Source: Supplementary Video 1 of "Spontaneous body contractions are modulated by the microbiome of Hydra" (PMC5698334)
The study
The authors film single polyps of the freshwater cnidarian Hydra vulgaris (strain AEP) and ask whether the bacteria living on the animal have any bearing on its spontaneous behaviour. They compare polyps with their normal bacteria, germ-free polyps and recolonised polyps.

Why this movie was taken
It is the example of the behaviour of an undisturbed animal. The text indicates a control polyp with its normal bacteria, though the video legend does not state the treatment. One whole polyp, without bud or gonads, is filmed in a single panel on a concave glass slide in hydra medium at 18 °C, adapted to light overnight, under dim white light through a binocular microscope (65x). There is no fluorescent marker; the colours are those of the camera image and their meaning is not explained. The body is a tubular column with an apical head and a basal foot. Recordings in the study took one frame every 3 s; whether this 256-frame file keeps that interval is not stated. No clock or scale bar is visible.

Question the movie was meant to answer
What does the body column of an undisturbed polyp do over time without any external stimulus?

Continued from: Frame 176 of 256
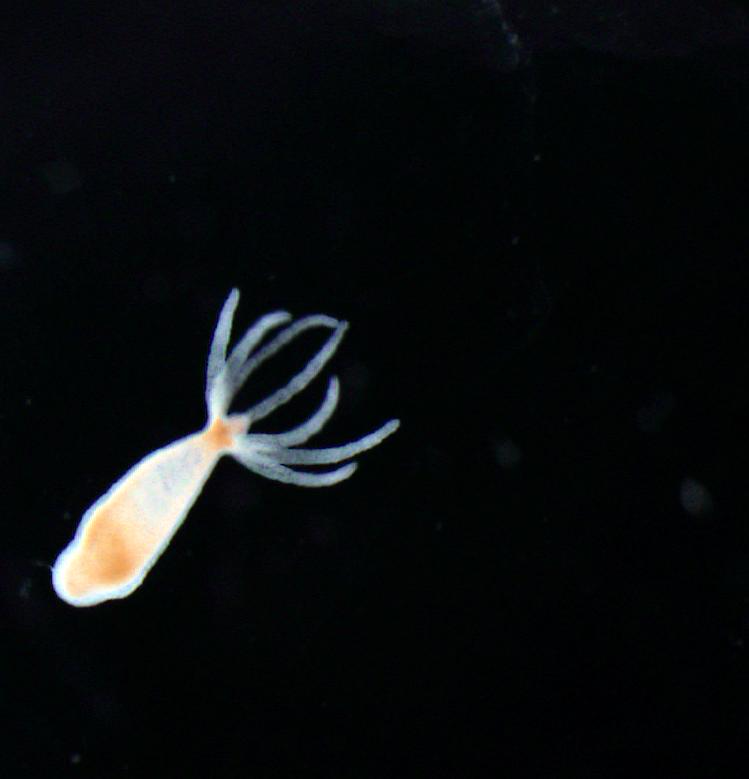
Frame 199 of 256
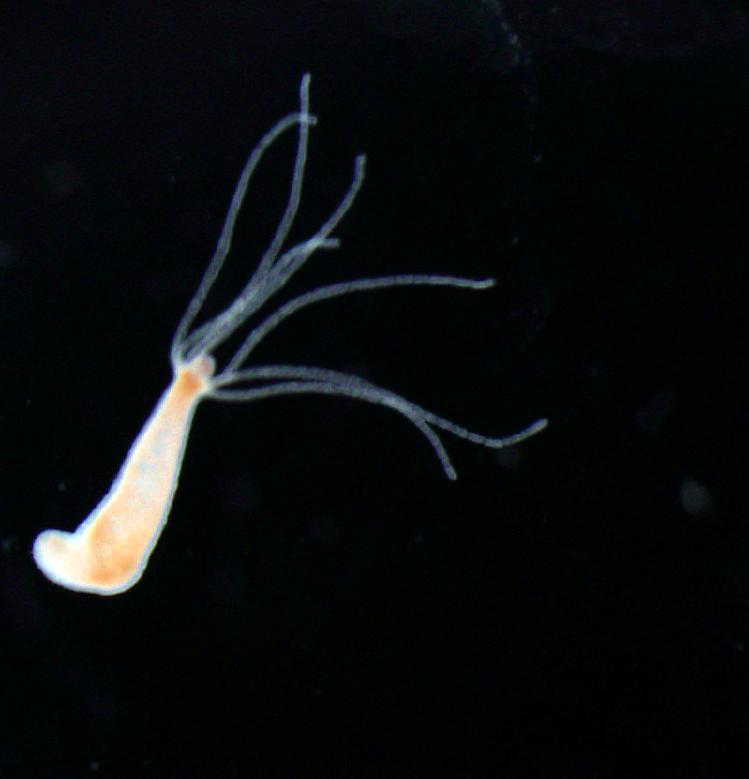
The polyp completes its fourth contraction and re-extends, so the full cycle has now repeated four times without a stimulus. The column is still pear-shaped at frame 180 and a ball by frame 184, slightly slower from onset than in the third cycle, so burst strength or timing probably varies.

All the tentacles begin lengthening between frames 187 and 191 while the body is still round, and most roughly double by frame 195. This again suggests that the drive lifts from the tentacle ring before column ectoderm relaxes. The column then about doubles from frame 191 to 199, some 24 s at the 3 s interval: the base pushes out first, then rests while the head advances.

A notch beside the pale base persists through the ball stage and becomes the inner bend of the hooked foot. Here the foot seems to fold sideways, which weakens my earlier telescoping reading. The clear patch below the neck vanishes by frame 184, dark spots appear briefly in the base around frames 190 to 193, and the mid-column patch returns by 199, consistent with gut fluid shifting footward and back, though unproven.

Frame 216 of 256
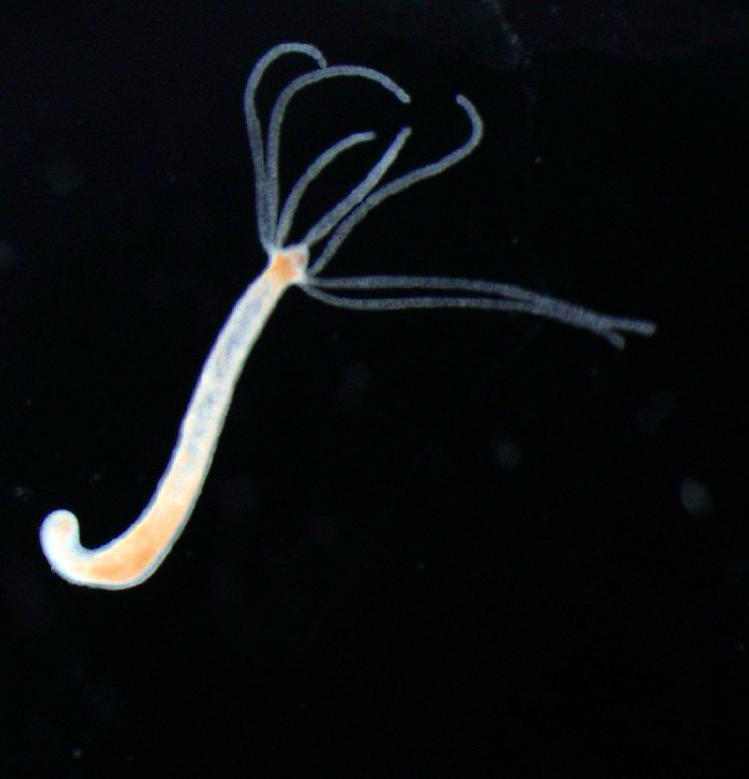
The polyp completes most of its fourth re-extension: the column gains about two-thirds in length over about 50 s at the 3 s interval, fastest before frame 205. As before, ectodermal relaxation and endodermal squeeze probably approach the wall's stretch limit. The bend above the foot barely shifts while the head advances. The pale foot slims and curls into a tighter hook, supporting the folding reading. Translucent spots along the mid-column merge and reach toward the neck by frame 216, consistent with thinning walls over clear gut fluid.

Another tentacle relay runs meanwhile. The outermost upper tentacle shortens by frame 205; its neighbour and one on the opposite side follow by frame 207, quickly enough to blur. These re-lengthen by frame 216 as two between them shorten, while the lower pair stays long. This again suggests local nerve-net recruitment that bypasses the column.

If the 51 to 58 frame spacing of the full collapses holds, the next is due between about frames 217 and 224. None has begun yet.

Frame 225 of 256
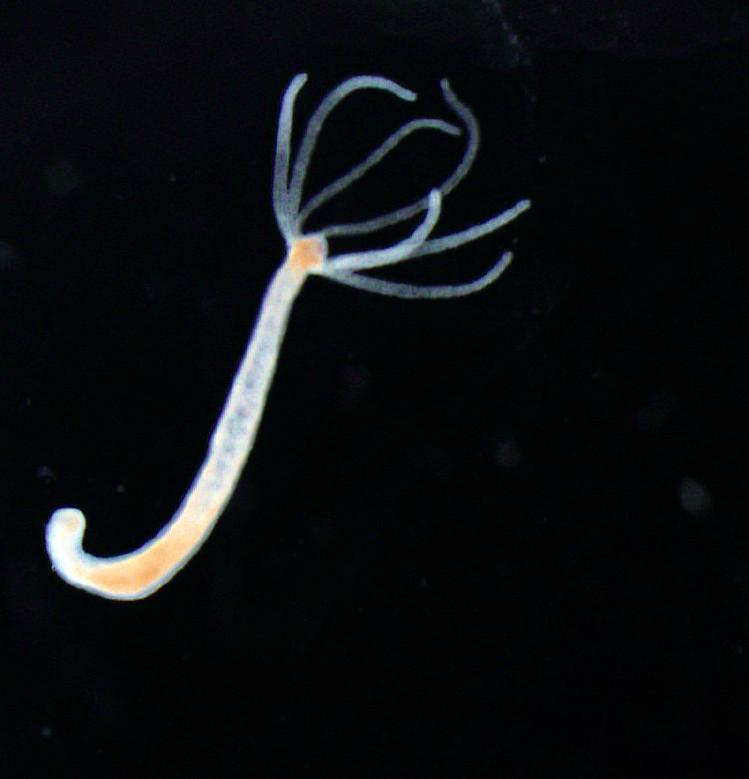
The polyp's column keeps stretching slightly while the drive to contract passes from one group of tentacles to another. The column gains about 10% in length and slims below the head, so its ectoderm is probably still relaxed under a steady endodermal squeeze. The foot keeps its hook, without the straightening that opened the third and fourth collapses.

One upper tentacle shortens by frame 219. It then re-lengthens with the two already short ones by about frame 222, just before the other four pull in. The outermost upper tentacle and one across the head shorten by frame 223, and the long lower pair loses about 40% by frame 225. Such quick sequential recruitment favours a drive spreading through the nerve net around the mouth, perhaps sparing tentacles that have just fired.

A similar swap immediately preceded the third contraction, but an earlier relay led to nothing at once. The predicted window of 217 to 224 has just passed without a collapse, so the pacemaker's rhythm is only approximate.

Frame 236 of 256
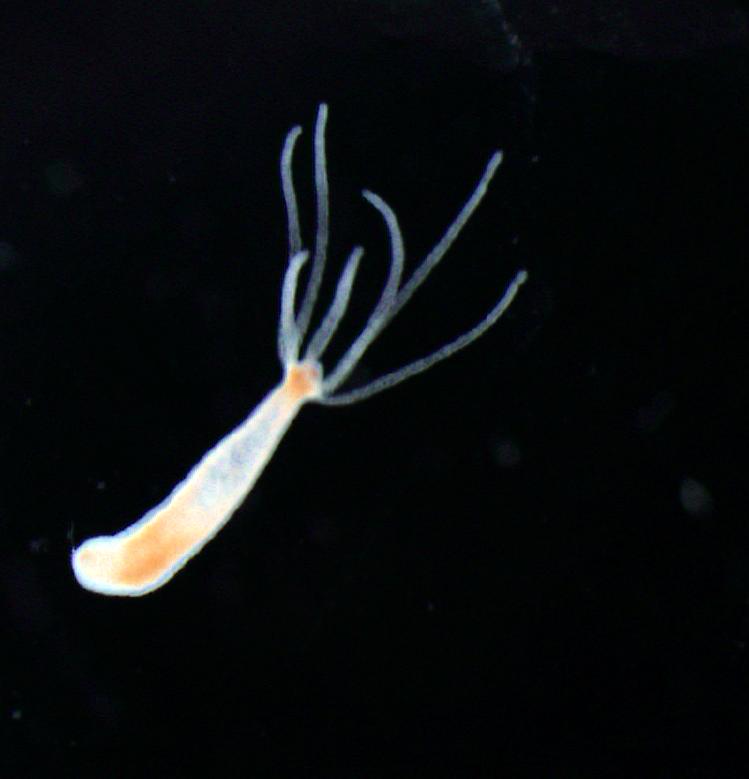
The polyp starts a fifth unprompted contraction, but in steps. Between frames 225 and 229 the column shortens by about 20%. The pull then lapses: by frame 232 the column has regained more than a third of the lost length as the head moves forward, the neck slims and several tentacles lengthen and thin. From frame 232 to 236, about 12 s at the 3 s interval, the column loses more than another quarter and thickens. In other work on Hydra, contraction bursts consist of repeated pulses, each adding tension; here an early weak pull probably lapsed before stronger ones followed. The partial pull at frames 52 to 56 was of similar size and also came shortly before a full collapse.

Onset falls near frame 226, just after the predicted window and about 60 frames after the fourth. The full collapses are therefore 51 to 60 frames apart, so the pacemaker is regular but not strict.

The hooked foot opens gradually and is nearly straight by frame 236, again probably under ectodermal tension. The head travels much farther than the foot. Two tentacles become short and thick by frame 236 while others stay long, so recruitment remains uneven. The ball has not yet formed.

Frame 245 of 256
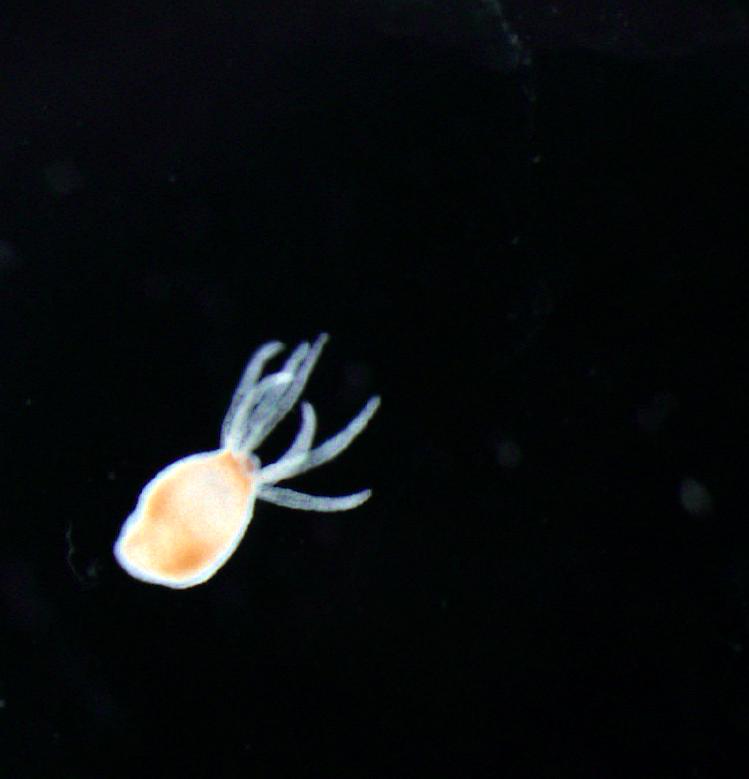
The polyp carries its fifth contraction almost to a ball, so the stronger pull after the stall did become a full-body contraction. The column loses about 45% of its length in roughly 27 s at the 3 s interval, fastest between frames 237 and 239 and more slowly after 242. Lengthwise ectodermal fibres probably approach their limit against packed tissue and gut fluid. The nearly round stage comes about 19 frames after onset, later than in the third cycle, but only 13 after the stall, so the weak first pull probably accounts for the delay.

The pale foot shrinks to a knob beside a persistent notch, and pigment splits into two flank patches, which favours folding over telescoping. The clear patch below the neck is lost by frame 245, probably as the wall thickens and fluid shifts.

The lowest tentacle and its long neighbour shorten by frame 239, the upper pair mostly after 241. Recruitment is staggered, yet all seven end short and thick.

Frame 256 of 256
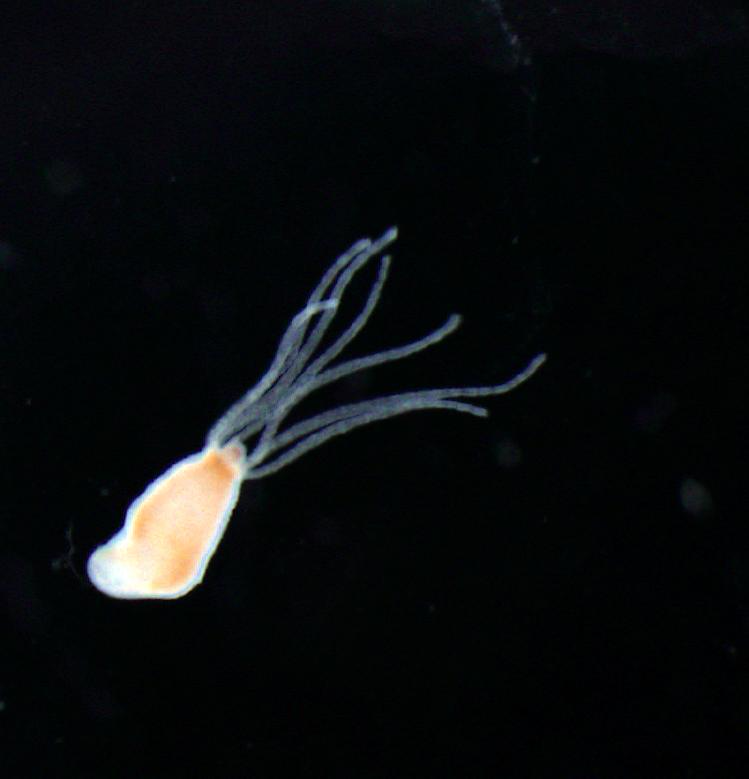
The polyp completes its fifth contraction, holds the ball briefly and begins re-extending as the movie ends. The column shortens by another tenth or so to frame 249 and stays round through frame 252, a hold similar to earlier ones and probably sustained by late pulses. The tentacles again recover first: one on the lower side of the head lengthens by frame 251, most others mainly after 252, ending roughly twice as long and thinner. Here the drive seems to lift quickly but not all at once, so simultaneous release is too strict a description.

The column then gains about 30% by frame 256. The base slides outward while the head barely moves, and the pale foot emerges beside the persistent notch, supporting unfolding.

Five unprompted full collapses, starting 51 to 60 frames apart (about 2.5 to 3 min at the 3 s interval), suggest an internal, approximate pacemaker; two partial pulls, each shortly before a full collapse, show that a drive can also fail to build up. This movie alone cannot show whether resident bacteria influence it.

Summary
The polyp works as a muscular tube around a fluid-filled gut. From other work, lengthwise ectodermal fibres shorten it, and endodermal circular fibres with elastic mesoglea help lengthen it, coordinated by nerve nets and epithelial pulses; both layers can also be active together in sustained contractions [PMC7452734]. None of these activities is recorded directly here.

The column contracted fully five times, starting near frames 6, 64, 115, 166 and 226. The spacing is 51 to 60 frames, about 2.5 to 3 min, since the study's companion video shows this same sequence labelled at 20 frames per minute. Each time the column shortened into a pear and then a near-ball, tightest about 16 to 23 frames after onset, and stayed round for several frames. Tentacles then lengthened before the column did. In the first four cycles the column re-extended, fast and then slowly, to a slender tube; the fifth recovery had only begun at frame 256. Twice the column also shortened by only about 20% and re-lengthened, at frames 52–63 and 225–232, each time shortly before a full collapse. Between column contractions, tentacles shortened singly or in relays while the column kept lengthening. The foot slid and often hooked, so it was weakly anchored.

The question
Without any visible stimulus, the column alternates between slow extension and faster full-body contraction. Frames 6–22, 64–79, 115–132, 166–187 and 226–249 show five collapses to a ball; frames 25–52, 84–115, 136–166, 191–225 and 252–256 show recovery, the last incomplete. The companion video also marks five full contractions. The spacing is fairly regular but not strict, which suggests an internal pacemaker, although undetected disturbances cannot be excluded.

The movie answers the descriptive question clearly for this polyp. It answers timing only partly, with four intervals from one animal in 13 min. Five contractions in that time correspond to about 23 per hour, well above the 7 to 8 per hour the study gives as the control average, so this stretch is not a typical rate. Other work found that high rates occur transiently after transfer to small containers such as concave glass, and that intervals in less confined polyps are random rather than even [PMC10396340]. The movie does not show electrical activity, and without germ-free or recolonised polyps for comparison it cannot show any bacterial influence.

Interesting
Tentacles contract in relays without the column (frames 94–115, 152–158, 205–225) and recover before it. This could mean separate but coupled control of tentacle and column ectoderm; other work finds distinct neuron subsets in tentacle, column and stalk [PMC8144215]. I am fairly sure of the dissociation, less of its cause. Calcium imaging of nerve and epithelial cells, with local nerve ablation, would test it.

Two weak pulls lapse after about 20% shortening, the first almost fully reversed by frame 63, the second only partly by frame 232, and a full collapse follows each. A burst may have failed to build before stronger pulses followed. I am sure of the two partial contractions, but not of their cause. Electrical recording alongside length measurement in many polyps would show whether pulse number sets contraction depth.

The hooked foot straightens as the third, fourth and fifth contractions build, then folds beside a notch in the later balls. Rising ectodermal tension acting on a weakly attached disc could explain this, as could a stalk circuit that fires first at burst onset, as reported in other Hydra [PMC8144215]. The straightening is clear, the mechanism a guess. Comparing attached and detached polyps, with labelled ectoderm viewed from the side, would test it and whether attachment alters rhythm.

